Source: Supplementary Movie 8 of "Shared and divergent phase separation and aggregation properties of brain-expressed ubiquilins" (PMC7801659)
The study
Ubiquilins (UBQLN1, 2 and 4) are closely related proteins that take part in protein quality control and are linked to neurodegenerative diseases. The authors compare how the three behave in the test tube, in transfected human cells and in human brain tissue, including whether the bright spots (puncta) they form in cells behave like liquid condensates or like solid aggregates.

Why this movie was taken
It accompanies the live imaging of HEK-293T cells overexpressing wild-type human ubiquilins fused to eGFP; this one is of UBQLN4. It is a small single-panel greyscale crop (42 by 42 pixels, 90 frames). Bright signal should be eGFP-UBQLN4, although the movie's own legend does not name the tag. The live-cell methods describe a Nikon A-1 confocal with a 40x water lens, about 24 h after transfection. Frame interval and scale are not stated for this movie, and no clock or scale bar is visible in the frames seen. No drug treatment or photobleaching is mentioned for it.

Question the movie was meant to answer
How do UBQLN4 puncta in a living cell behave over time, in number, shape, size and position?

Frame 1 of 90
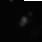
UBQLN4 is a shuttle protein: its N-terminal UBL domain docks on the proteasome, its C-terminal UBA domain binds ubiquitin chains, and the STI1 repeats between them bind client proteins and help the molecule self-associate. From work on UBQLN2 especially, many weak contacts of this kind can condense ubiquilins into liquid droplets, and ubiquitin binding can dissolve them. Overexpression in HEK-293T cells probably raises UBQLN4 enough to favour assembly, so the movie asks whether its puncta act as liquids, which should fuse, round up and exchange material, or as solids, which would touch without relaxing.

At the start, UBQLN4 (presumably the eGFP fusion) is already concentrated in a few assemblies, with little visible signal between them, though this dim display could hide a diffuse pool. The main assembly has two lobes, a brighter one joined to a fainter one. A much weaker punctum lies nearby, and another is cut off at the crop edge; the solid white block is an overlay, not protein. The two lobes could be droplets beginning to fuse, stuck aggregates, or separate puncta too close to resolve. One frame cannot decide; whether they merge and round up, separate or keep this shape will be informative.

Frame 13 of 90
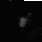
The UBQLN4 lobes stay together but keep rearranging, without relaxing into one round body. The assembly draws in to a more compact shape about halfway through the interval, then extends again, so that brief rounding does not count as completed fusion. It ends broader at one end, with the once-fainter lobe now nearly as bright as its partner. Exchange between the lobes cannot explain this alone, because the whole assembly dims by about a fifth at frame 5 and then gains to end roughly 40% above its starting signal, while the weak neighbour hardly changes. Tilting or rising into the focal plane is the simplest cause; net recruitment of UBQLN4 is possible. The broad end hints at a third punctum, so this may be a cluster of several puncta jostled by cytoplasmic motion.

A fluid droplet should round up under surface tension, but with the frame interval unknown, slow relaxation cannot be told from puncta that are merely tethered or stuck. The weak neighbour stays separate and nearly in place, while the punctum at the crop edge fades almost from view, probably by moving out of the crop or focus rather than dissolving.

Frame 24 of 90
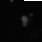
The UBQLN4 assembly behaves as a linked pair that swings through the cytoplasm without completing fusion. Its broad end gathers into one rounded, larger lobe with a smaller lobe attached at a narrow waist. The pair then pivots from tilted to nearly upright, which fits cytoplasmic jostling of bodies that are tethered or adhering. The possible third punctum is no longer distinct, so it may have coalesced into the larger lobe, although rotation or overlap would look the same.

Late in the interval the smaller lobe dims and the waist softens into a taper. UBQLN4 could be flowing into the larger lobe, as in slow liquid coalescence, but that lobe does not brighten in return, so tilting out of focus is at least as likely. The near-equal lobe brightness seen earlier was therefore not lasting.

The punctum at the crop edge reappears, supporting movement rather than dissolution, while the weak neighbour shifts slightly and remains separate.

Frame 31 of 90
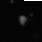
The two UBQLN4 lobes survive as distinct bodies for most of this interval, then draw together into their most compact form since the transient rounding earlier. The smaller lobe regains signal and stands out again across a clear waist about two-thirds of the way through. Its dimming at frame 24 was therefore probably tilt or focus rather than UBQLN4 draining into its partner.

Over the last two frames the assembly shortens quickly into a blunt wedge and the waist nearly disappears. Liquid lobes beginning to coalesce would do this, but so would a linked pair tipping end-on so that its lobes overlap. Because an earlier compaction reversed, only lasting roundness would favour fusion.

The whole assembly also brightens by about 40% while its weak neighbour fades slightly, so this is not a uniform change in illumination. The neighbour's entire signal is smaller than that gain, so transfer from it cannot be the main source. Movement into focus probably explains much of the gain; net recruitment of UBQLN4 cannot be excluded.

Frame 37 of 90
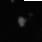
The UBQLN4 assembly stays compact but does not round up, so the drawing-together seen at frame 31 has not become a completed fusion. The assembly holds a three-cornered outline, broad at one end and tapered at the other, for most of the interval. By the last frame a bright small lobe stands out again at the tapered end and a dimmer shoulder projects from the side of the main body.

Three closely packed puncta that adhere and shift around one another would explain this shape, which weakens the earlier suggestion that the third punctum had coalesced. A single viscous or gel-like body relaxing too slowly to become a sphere remains possible, because these features are near the limit of the image's detail.

The assembly's overall signal changes little, giving no sign of net UBQLN4 recruitment. The weak neighbour remains separate, and the edge punctum moves further into the crop and back out, so its earlier disappearance again looks like movement.

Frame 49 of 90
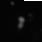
The UBQLN4 assembly lengthens back into two lobes, so its long compact phase did not end in one settled round body. It is still blunt at the start, then extends to about twice as long as wide. A shallow waist appears over the second half between two lobes of similar size, but the bridge there keeps most of the lobes' brightness, so they are still broadly joined. The pair also reverses its lean, with one lobe swinging beneath the other, as expected of adhering or tethered bodies turned by cytoplasmic motion.

The assembly's total signal stays steady, so UBQLN4 already in view is being redistributed rather than new material entering focus. Puncta that had overlapped and now unfold would do this. So would a single soft body being pulled out by cytoplasmic forces, because surface tension alone would not re-form a waist. The waist therefore does not show whether the compact body had fused.

The side shoulder fades as the pair opens, and the larger lobe brightens at the end. A third punctum may have joined it, but rotation or focus could do the same. The edge punctum, now fully in view, is round and separate; the weak neighbour persists.

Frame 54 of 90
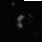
The UBQLN4 assembly unfolds into a bent chain, moving further from fusion. For the first two frames the larger lobe stays broad and blunt. From frame 52 it lengthens obliquely and its free end reaches out to one side, while the waist thins and falls from most of the lobes' brightness to a little over half. The smaller lobe tilts the other way, so the assembly ends as a crescent that bends at the waist. Adhering puncta turning about a flexible contact, probably pushed by cytoplasmic motion, would look like this; so would a soft body whose neck is being drawn out.

The stretched lobe may be two puncta swinging side by side, in which case the third punctum stayed distinct rather than merging. Local stretching or movement during the scan could look the same.

The edge punctum stays compact and only jitters, so the elongation is not a field-wide distortion. The weak neighbour remains separate and dim. A still fainter spot can now be made out beside it, on the side toward the smaller lobe. It may be a small punctum coming into focus; nothing shows it leaving the assembly.

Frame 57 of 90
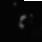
The UBQLN4 assembly keeps its bent chain form while it is carried sideways, so the linkage withstands movement even as it thins. Both lobes, the edge punctum and the weak neighbour end displaced in the same general direction, though not in equal steps. The upper lobe moves gradually, while the edge punctum moves mostly in the last frame. Bulk cytoplasmic flow or movement of the whole cell probably accounts for much of this, with local jostling added; stage drift could contribute the shared part.

The lobes also shift relative to each other and their centres move slightly further apart. The bridge dims to a little under half the brightness of the smaller lobe by frame 56 and holds there at frame 57, when the crescent looks smoother. A soft neck being drawn out would do this, as would a flexible contact between adhering puncta. UBQLN4 flow between lobes is not demonstrated.

The edge punctum dims a little and the weak neighbour looks more compact, most simply through focus changes. Both remain separate from the chain.

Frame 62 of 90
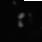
The link between the two UBQLN4 lobes keeps thinning, which moves the assembly toward fission rather than fusion. The crescent straightens by frame 59 as the bridge dims, the bridge recovers partly at frames 60 and 61, and by frame 62 it carries only about a third of the smaller lobe's brightness. It is still above background, so the lobes remain joined. Their centres move only slightly apart and the pair still travels together.

The upper lobe stretches at frame 60, with a hint of two bulges, then gathers into a shorter oval, while the lower lobe ends tapered toward the gap. A soft neck under tension could leave that taper, but so could a small punctum from the chain swinging in against the lower lobe. Neither lobe becomes a sphere, so liquid recoil is not established, and turning or focus changes could explain why the bridge brightens and dims.

The weak neighbour dims only slightly, then recovers a little displaced, so it stays in view; the fainter spot beside it also persists.

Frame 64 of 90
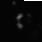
The two UBQLN4 lobes are still linked by a faint bridge that neither strengthens nor breaks, holding at about a third of the smaller lobe's brightness through frames 63 and 64. Blur alone is unlikely to supply it, because the lobes are already well apart. The bridge could be a thin neck of UBQLN4 or small puncta between the lobes.

The upper lobe briefly shows two offset bulges at frame 63, then returns to one slanted oval, while the lower lobe tilts to restore the crescent. This supports two adhering puncta within the upper lobe, although movement during the scan could produce the same step. Neither lobe rounds up, so fusion has not advanced.

The upper lobe shifts sideways more than the lower one, and the weak neighbour moves slightly the same way. Shared cytoplasmic or cell movement, with the lobes turning about a flexible link, probably explains this.

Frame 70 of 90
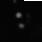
The UBQLN4 assembly now divides: its thin neck gives way and both pieces become compact, the first behaviour here that looks like liquid relaxation. At frame 65 the bridge is only a thin arc at about a quarter of the smaller lobe's brightness, at frame 66 it is almost gone, and by frame 68 the gap is at background, where it stays. The pieces hold about three-fifths and two-fifths of the signal, and together nearly all of what the joined assembly had. UBQLN4 is therefore shared out rather than lost, which fits fission better than one end leaving focus, although a strand too dim to see could remain.

The upper lobe changes from a slanted bar to a sideways oval, then becomes nearly round by frames 69 and 70, while the lower lobe loses its taper and shortens. Surface tension would pull fluid pieces into this form once a stretched neck breaks, and the two bulges suspected in the upper lobe may have coalesced. Two adhering puncta turning to overlap would also look round. What broke the neck is not visible; in other human cells, crossing ER tubules mark where P-bodies and stress granules divide (PMC10088059).

The edge punctum moves partly out of the crop. The weak neighbour dims, with the fainter spot still beside it.

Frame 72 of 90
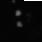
The two UBQLN4 puncta remain apart but travel together, so the break in the chain is holding. The gap stays dark through frame 72 and their spacing hardly changes. The upper punctum shifts mainly away from its partner and the lower one follows while swinging sideways, bringing the pair nearly upright. The weak neighbour barely moves, which argues against stage drift. Local cytoplasmic flow probably carries both puncta, though a shared structure, such as a membrane or filament, or a link too dim to see could also keep them together.

Both bodies stay compact. The upper punctum becomes slightly flat-sided and the lower one extends on one side, but these are small departures from roundness, no larger than the wobble of UBQLN4 puncta after they merge in the paper's fusion movies. They neither undo the rounding seen at frame 70 nor establish a stiff, faceted aggregate. Neither punctum shows a clear loss of UBQLN4.

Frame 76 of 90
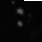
The two UBQLN4 puncta now move more independently, which favours a real break of the chain over a hidden rigid link. Their spacing widens through frame 74, narrows at frame 75, then widens again at frame 76 as the upper punctum jumps away while the lower one barely moves. A slack tether remains possible. The edge punctum meanwhile moves into the crop, opposite to the upper one's jump, so local cytoplasmic jostling explains this better than stage drift or whole-cell movement.

The upper punctum stretches obliquely by frame 75, to about a third longer than wide, and ends as a broad, slightly bent body. It may still hold two adhering puncta, or be one soft body deformed by flow, so its near-roundness at frame 70 does not settle whether they had coalesced; movement during the scan could also contribute. Its peak dims as it spreads while its total signal holds, so UBQLN4 is rearranged rather than lost. The lower punctum loses its side extension and becomes a compact oval, through relaxation or turning. The weak neighbour stays separate.

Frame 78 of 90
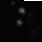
The two UBQLN4 puncta stay separate while the upper one pulls itself into a more compact body, but it ends with a faint tail rather than as a clean sphere. Its bent form becomes three-cornered at frame 77, then a rounder core at frame 78, with the tail curving from its lower side toward the gap. A soft body gathering in while a strand trails behind would do this, and so would a second, dimmer punctum turning partly out of focus. The tail is clear only in frame 78 and is close to compression noise, so it is not yet evidence of a re-forming bridge; it does not reach the lower punctum.

The upper punctum moves sideways toward the weak neighbour, while the lower one shifts slightly the other way. Their spacing dips and recovers, so the pair mainly tilts. A slack tether could keep that distance, but independent jostling fits too. The edge punctum hardly moves, making whole-field drift unlikely.

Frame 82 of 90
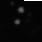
The two separated UBQLN4 puncta both become rounder, the clearest such change since frame 70, and the chain does not re-form. The tail on the upper punctum shortens to a broad shoulder by frame 80 and is almost gone at frame 82. The lower one passes from a tilted oval through an upright one to a compact, nearly round body by frame 81. Surface tension drawing in soft, fluid material would do this, without a clear loss of UBQLN4. Clustered puncta turning to overlap would also look round, however, and the frame 70 rounding did not last; the flattened undersides are too close to compression blocks to show stiffness.

The gap stays dark, and the spacing widens slightly before recovering. All the puncta shift somewhat the same way, the lower one furthest, so cell movement or slight drift probably adds to local cytoplasmic jostling. The edge punctum and weak neighbour look dimmer and more diffuse, more likely through focus than dissolution.

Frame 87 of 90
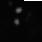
The two UBQLN4 puncta draw closer but do not rejoin, and both stay compact. Their spacing shrinks until frame 85, then widens slightly, while the gap stays dark. Random cytoplasmic jostling can do this without attraction; a slack tether is still possible.

Their outlines wobble rather than returning to the elongated lobes of the chain. The upper punctum looks like two offset parts at frame 83, an oval at frame 84, three-cornered at frame 85 and nearly round at frame 86, then a slanted oval again. The lower one lengthens and tilts, is almost round at frame 86 and ends slightly tapered. These changes are about as large as those of merged UBQLN4 puncta in the paper's fusion movies, so soft droplets deformed by cytoplasmic forces fit them as well as tumbling, irregular clusters do. Neither shows a clear loss of UBQLN4.

The upper and edge puncta end shifted the same way, the lower one much less, and the weak neighbour hardly at all. Local flow or cytoskeletal movement therefore fits better than stage drift.

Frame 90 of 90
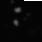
The two UBQLN4 puncta end the movie apart, compact but slightly oval rather than spherical. Their spacing widens mainly by frame 88, undoing the recent approach, and the gap stays dark. The upper punctum and the edge punctum both shift toward the crop edge in that step while the lower one moves slightly the other way, as expected of local cytoplasmic jostling rather than attraction or stage drift.

The upper body stretches obliquely at frame 89 and ends broad with a shallow notch, which fits two adhering puncta turning within it. The lower one lengthens and keeps a taper. Soft bodies deformed by flow could look similar. The faint spot persists between the weak neighbour and the lower punctum.

Over the whole movie, one UBQLN4 assembly stretches, thins at a neck and divides into two bodies that share its signal and stay apart. A gradually thinning neck and compact pieces fit fission of a soft or viscous condensate pulled by cytoplasmic forces. A cluster of adhering puncta coming apart remains possible. The lower piece ends about 30% brighter than just after the split, through focus or recruitment. Without a time scale or an exchange measurement such as FRAP, the material state is not settled.

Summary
UBQLN4 links ubiquitinated clients to the proteasome, and its STI1 repeats can help it self-associate. Overexpression probably favours the puncta seen here, presumably eGFP-UBQLN4. The paper lists this movie as fission of UBQLN4 puncta. The frame interval is not stated, so times are frame numbers.

At frame 1 the main UBQLN4 assembly has two unequal lobes, with a weak neighbour and an edge punctum nearby. The lobes pivot and draw together, most strongly around frames 31–37, when a three-cornered outline could be several packed puncta or one soft body. The assembly lengthens into two broadly joined lobes by frame 49 and a bent chain by frame 54. Its bridge then thins, with small recoveries, from most of the lobes' brightness at frame 49 to about half at frame 56 and a third at frames 62–64. It breaks at frames 65–68 and does not visibly return. The two pieces share nearly all of the signal, about three to two, quickly become compact and wobble between nearly round and oval until frame 90. Fission of a soft condensate pulled by cytoplasmic forces fits well; separation of adhering puncta remains possible.

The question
The movie largely shows how an assembly divides. In number, one bilobed assembly becomes two separate bodies (frames 1, 62, 68 and 90), while the weak neighbour, the edge punctum and a fainter spot visible from about frame 52 never join them. In shape, a chain about three times as long as wide becomes two pieces that are mostly no more than a third longer than wide, within or near the range of merged puncta in the paper's fusion movies. In position, all puncta move locally, partly together and partly independently, with no evident directed transport. No lasting fusion is seen here. Material state is not established, because time scale, depth and molecular exchange are missing; the compact form at frame 37 may or may not have been a single body.

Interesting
First, the neck thins over roughly 20 frames before it breaks, and signal is conserved across the break. I am fairly sure of the separation within this focal plane, but the force is a guess. Flow, the cytoskeleton or a crossing membrane could do it; ER tubules mark division sites of P-bodies and stress granules in other human cells (PMC10088059). Fast volumetric imaging with labelled ER, microtubules and actin, with and without nocodazole or latrunculin, would test it.

Second, these lobes stay in contact for some 65 frames without settling into one sphere, yet in the paper's companion UBQLN4 movies touching puncta appear to merge into one rounded body. The same protein may therefore form puncta that can both fuse and divide, with the outcome set by viscosity, surface coat or outside force. I am moderately sure of the contrast, but not of the cause. FRAP, super-resolution imaging and UBA or STI1 mutants would help.

Third, the main assembly is about 60% brighter at frame 37 than at frame 1, with a dip around frame 23, and the smaller piece gains about 30% after the split while the larger hardly changes. UBQLN4 recruitment is possible, but my confidence is low because focus could explain it. Calibrated z-stacks measuring total signal, plus photoactivated UBQLN4, would separate these.

